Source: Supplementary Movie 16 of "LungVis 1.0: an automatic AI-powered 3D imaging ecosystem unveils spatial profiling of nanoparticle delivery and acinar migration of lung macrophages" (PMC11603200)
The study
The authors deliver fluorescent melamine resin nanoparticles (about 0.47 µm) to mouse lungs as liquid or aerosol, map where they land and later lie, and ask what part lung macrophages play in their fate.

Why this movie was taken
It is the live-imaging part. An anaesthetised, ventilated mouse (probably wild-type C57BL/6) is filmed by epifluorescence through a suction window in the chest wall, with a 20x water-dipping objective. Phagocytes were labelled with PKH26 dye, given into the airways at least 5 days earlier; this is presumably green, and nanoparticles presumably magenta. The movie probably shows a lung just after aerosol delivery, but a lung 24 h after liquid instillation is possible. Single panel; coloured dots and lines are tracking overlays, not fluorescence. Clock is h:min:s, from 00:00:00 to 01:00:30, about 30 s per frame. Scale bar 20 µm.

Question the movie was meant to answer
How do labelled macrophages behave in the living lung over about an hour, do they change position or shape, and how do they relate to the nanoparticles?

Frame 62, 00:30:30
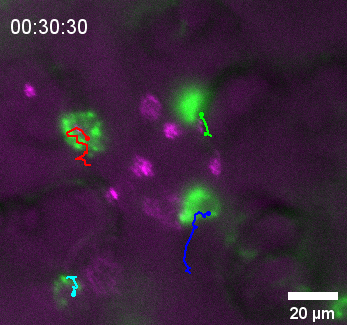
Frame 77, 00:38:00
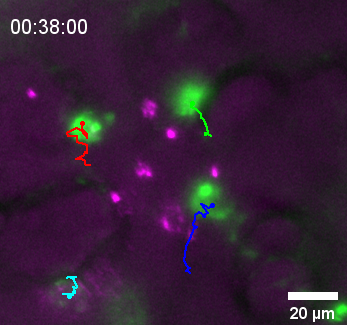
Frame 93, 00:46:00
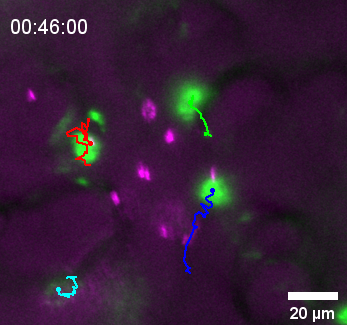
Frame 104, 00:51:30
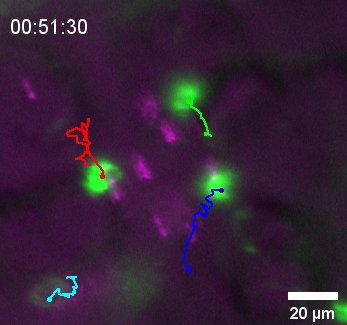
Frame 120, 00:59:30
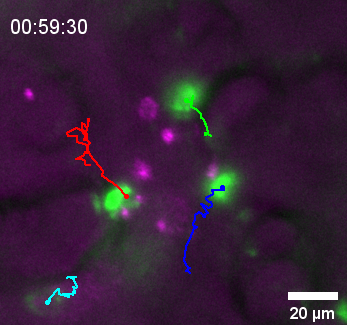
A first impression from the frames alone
A macrophage ferries a particle roughly 40 µm across the alveolar surface without clear engulfment. Frames: the particle leaves its place from about 26:30. It follows the cell through spreading, contraction, reversal and two advances, and ends among formerly distant particles, by my rough scale-bar estimate about 40 µm away in a straight line. For part of the way it lies outside the bright body. Isolated free particles move only a few µm. Inference: a macrophage may redistribute particles as external or loosely wrapped cargo before uptake, so a final map of particles need not match where they landed. Identity across the 30:30 discontinuity is probable, not certain.

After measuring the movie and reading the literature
One lung macrophage picks up and carries a particle
In one film of a living mouse lung, one of four tracked macrophages picks up a nanoparticle spot that had sat still and carries it to a place about 40 µm away, but the images cannot tell whether the cell had already swallowed it.

Whether the particle was outside the cell while it was carried, which is the new part of the claim, cannot be tested in this movie. What can be shown is one event: one of four tracked macrophages, in one movie, carries one particle spot a long way.

For 52 frames the spot sits still to within about 2 µm while the left macrophage spreads until its edge is about 1 µm away. The spot then leaves, passes over or through the cell, dims as if out of focus, emerges on the far side beside an arched arm, is drawn back, and travels with the cell to the wall junction. Corrected for drift it is 28 µm from its start at frame 85, 19 µm at frame 94, and 39-44 µm near the end. Its steps correlate with those of the cell at 0.5-0.85; still neighbours show no such link. One spot lies within the cell outline on both sides of the jump near 30:30. The last ten frames are crowded, and identity there is less certain.

Contact does not guarantee carriage. Of three spots that touched bright cell signal, one was carried far, one at the junction moved about 7 µm, and one on the right stayed within 2 µm through 33 frames of contact. Five untouched spots moved under 3 µm.

That macrophages relocate particles is the source paper's own conclusion. Fig. 6a shows this very cell, though no particle path is plotted, and Fig. 7 and the slice imaging argue the same by other means. A later study in living lungs reports crawling to and engulfing inhaled particles. Only the path of this single spot is left as new.

For external cargo: for five frames the spot lies 2-5 µm outside the bright body, and it shifts around the cell. Against: the spot overlaps the cell for much of the other route, the dye may mark the cell unevenly, and the microscope gives no depth. Faint green at the spot is no different from glare at the same distance from the edge, which proves neither view. Uptake or wrapping by a thin arm is the simpler reading; lifting by a lamellipodium before engulfment is known in culture. A neighbouring unlabelled cell is unlikely but not excluded.

The last frame reads 01:00:30 in the movie but 02:02:00 in Fig. 6a, and the legend says 2 h. Speeds taken from the movie clock are probably doubled.

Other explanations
1. Surface-bound external cargo before uptake: fits 84-88 and the changing offset; no depth or membrane information. About 0.2-0.25.
2. Tissue drift or focus: shared drift of 2-4 µm and a focus/brightness step at 61-62 are real, but neighbours do not follow the target. Under 0.02.
3. Spot swap: dimming in 57-61, crowding at the end. About 0.07 in the middle of the route; about 0.2 for exact identity in the last ten frames.
4. Carriage by an unlabelled second phagocyte moving alongside: spot follows this cell's arm and body, but not excluded; the paper says about 25% of NP+ cells are PKH-negative. About 0.05.

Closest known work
PMC11603200 (opened; nearest): same movie and conclusion that phagocytosis and migration relocate nanoparticles. Left as new: only the path of one spot (still, picked up, out, back, out again) and its position relative to the bright body.
PMC12594175 (opened, passages): PKH26-labelled alveolar macrophages in living mice crawl to and phagocytose inhaled quantum dots within an hour; no path of a carried particle in the passages read.
PMC3791455 (opened, passages): in culture, lamellipodia lift surface-bound bacteria before engulfment; a comparable detachment step, not carriage over tens of µm.
Neupane et al. 2020 (Cell 183:110): not opened, seen only as cited in PMC12594175; patrolling alveolar macrophages.

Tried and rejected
Drift or focus as cause: rejected with static spots. Splice at 61-62: a step exists but the spot is within the cell on both sides. Dim-sheet test around the particle: inconclusive. "Contact always moves a particle": contradicted by the right-hand spot. Automatic tracking failed near the red overlay (frames 101-103) and in the crowd at 118-122; those points were read by eye. Searches for dragged or surface-bound cargo found no lung example. My first version cited some pixel measurements to; they are from a check.

